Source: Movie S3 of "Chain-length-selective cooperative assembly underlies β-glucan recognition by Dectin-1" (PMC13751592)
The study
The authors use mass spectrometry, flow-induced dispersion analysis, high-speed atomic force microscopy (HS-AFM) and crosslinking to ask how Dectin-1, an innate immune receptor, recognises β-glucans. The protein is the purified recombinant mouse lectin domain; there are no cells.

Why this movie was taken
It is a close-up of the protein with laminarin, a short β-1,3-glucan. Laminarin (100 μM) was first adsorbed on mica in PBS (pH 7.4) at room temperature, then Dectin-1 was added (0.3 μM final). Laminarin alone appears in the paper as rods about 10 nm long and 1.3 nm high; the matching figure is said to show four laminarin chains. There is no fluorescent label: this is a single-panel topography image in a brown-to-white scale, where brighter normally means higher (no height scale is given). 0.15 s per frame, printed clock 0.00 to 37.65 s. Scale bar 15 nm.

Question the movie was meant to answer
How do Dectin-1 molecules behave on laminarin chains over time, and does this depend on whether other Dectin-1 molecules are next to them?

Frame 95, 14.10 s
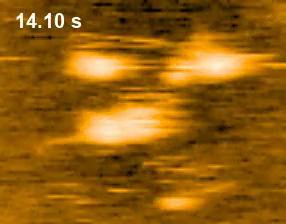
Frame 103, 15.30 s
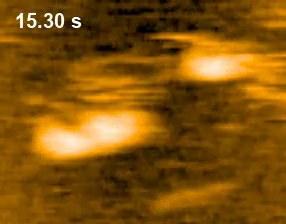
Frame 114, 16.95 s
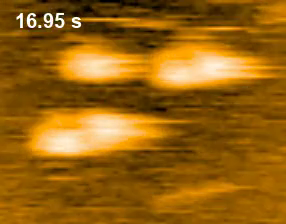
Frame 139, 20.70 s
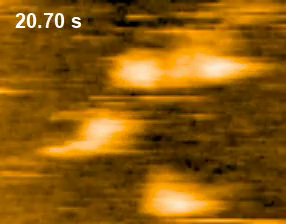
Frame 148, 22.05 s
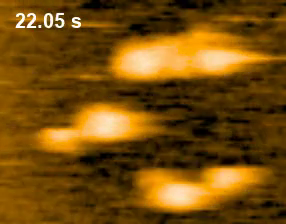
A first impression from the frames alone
The outer lobe appears in two positions, and the closer one seems longer-lived. Seen, with rough distances judged against the scale bar: in lasting pairs the lobe centres are about 9–10 nm apart and touching (7.50–9.60, 16.05, 29.25–31.05 s). Compact, nearly separate outer lobes lie about 11–12 nm away and are often about to leave or newly arrived (13.50, 14.85–15.00, 18.15, 22.05, 26.85 s). At 18.15 s the lobe sits farther out just before it is lost, while at 15.00 s a far lobe comes into contact by 15.15–15.30 s. Inference: Dectin-1 may land at an outer site, then either move into a contact position that retains it or leave. This would explain why a neighbour on the same glucan often fails to hold a visitor. The lobe at 33.30–34.05 s is far out yet fairly persistent, so the rule is not strict.

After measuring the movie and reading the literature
Near lobe looks grown, not moved
On one sugar chain, a protein blob that seemed to slide towards its neighbour and become stable in most changes instead gained material in the gap without losing its outer edge; whether that is a second molecule or the same one imaged larger cannot be told.

Dectin-1 lands on short glucan rods and usually leaves within a fraction of a second; beside a neighbour, some lobes stay for seconds. The first reader saw the outer lobe of one assembly in a near and a far position and suggested a molecule lands outside, then moves in and is held.

First, what is missing: heights are uncalibrated, trace and retrace are not available, and my shape test could not tell two molecules from one elongated lobe. Everything about spacing comes from one assembly.

The positions are real: about 8 and 12 nm, with near runs of 31, 20 and 13 frames and a short fourth. Three of four near runs began from the far state and three of four ended through it.

A simple slide is not supported. Near lobes are larger: 80 against 46 nm2, with twice the display volume. I listed every adjacent-frame change between compact and large. Of 14, four are flicker. Of the other 10, six show the apex moving inward with gain in the gap and at most 0.6 units lost beyond the compact apex; averaged images agree, whereas a synthetic slide gives equal gain and loss, 5.5 each. Four of 10 differ: one grows outward, one streaked frame (87/88) looks like a move, one is a change of the whole assembly, and in one nearly the whole lobe disappears.

Nearness alone does not retain the lobe: compact near lobes are lost in the next frame as often as compact far ones (9/18 v 18/47), while large near ones were never lost outright (0/64). Yet spacing keeps a small partial association (-0.24 against 0.33 for volume), and by sojourn the size effect is marginal (p 0.005, or 0.05 with flickers merged). Large lobes also outlast compact ones on the lower-right chain without a resolved neighbour.

What is seen is growth into the gap. That it is a second Dectin-1 is inference, about 50%; the added spot lies 3.4-5.3 nm from the outer lobe, near the 5.4 nm hydrodynamic diameter. One molecule settling and imaging larger is about 35%, favoured by gradual growth and greater height at near. A slide with elongation is not excluded.

The paper reports two adjacent lifetimes, 0.56 and 5.11 s, sorted only by presence of a neighbour. In the passages read, lobe size and spacing on laminarin are not analysed; Fig. 8 itself could not be opened. Tip disruption of weak binding is known. Other movies opened cannot test this. The gain is a caution: one blob need not be one molecule, nor 'adjacent' one state.

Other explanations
1. Same molecule settles, tilts or stops moving and images larger, from a fixed outer edge: about 35%. For: elongated single-lobe fit as good, gradual growth at 99-103 and greater height, large lobes without a resolved neighbour. Against: compact lobes are often smooth (frames 100, 180, 220); growth must match apex shift to hold the edge.
2. Reader's model, an outside landing then an inward slide into a retaining contact: about 10%. For: far precedes near in 3 of 4 runs; 87/88 resembles a move; spacing keeps a partial association (-0.24). Against: 6 of 10 changes lack outer loss; compact-near lobes are lost as often as compact-far (9/18 v 18/47). A slide combined with elongation is not excluded and overlaps with rival 1.
3. Tip convolution, streaks or tip sweeping as the whole cause: about 5%. Tip disruption of weaker binding is documented (PMC7496922), and some one-frame lobes are scan fragments. Against: near runs of 13-31 frames with repeated shape.
That lobe size contributes to measured spacing is common to the best explanation and rival 1.

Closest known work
PMC13751592 (opened, source; nearest): same two adjacent-lifetime populations and neighbour stabilisation. Left as new: lobe size separates brief from lasting visits better than spacing does in this one assembly, and most near/far changes add material rather than move it.
PMC7496922 (opened in passages): scanning removes singly attached streptavidin more than doubly attached; same caution, different system.
PMC11296705 (search abstract only): cooperative cofilin clusters on actin by HS-AFM.
Earlier Dectin-1 oligomer work (source refs 14, 15) seen only as cited in the source. Searches 29, 30, 31, 33, 34 gave nothing closer.

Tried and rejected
Two-Gaussian fits per frame: parameters hit bounds and the lobe fit entered the body. Spacing alone as predictor: weaker than volume. Pure inward move of an unchanged lobe: contradicted in 6 of 10 changes, but 87/88 looks like one. Frame-by-frame flank tracking: too noisy, SD 1.3 nm. Two-lobe v one-broad-lobe fit: did not separate the explanations; the run stopped with an error at the sixth of seven pairs, so 5 pairs are reported. My first set of changes was hand-picked and omitted 84/85, 87/88, 128/129 and 208/209; replaced by the exhaustive list. Consecutive duplicate frames: none. Saturation 0.2% of pixels. Upper chains: molecules cross and merge, not used.

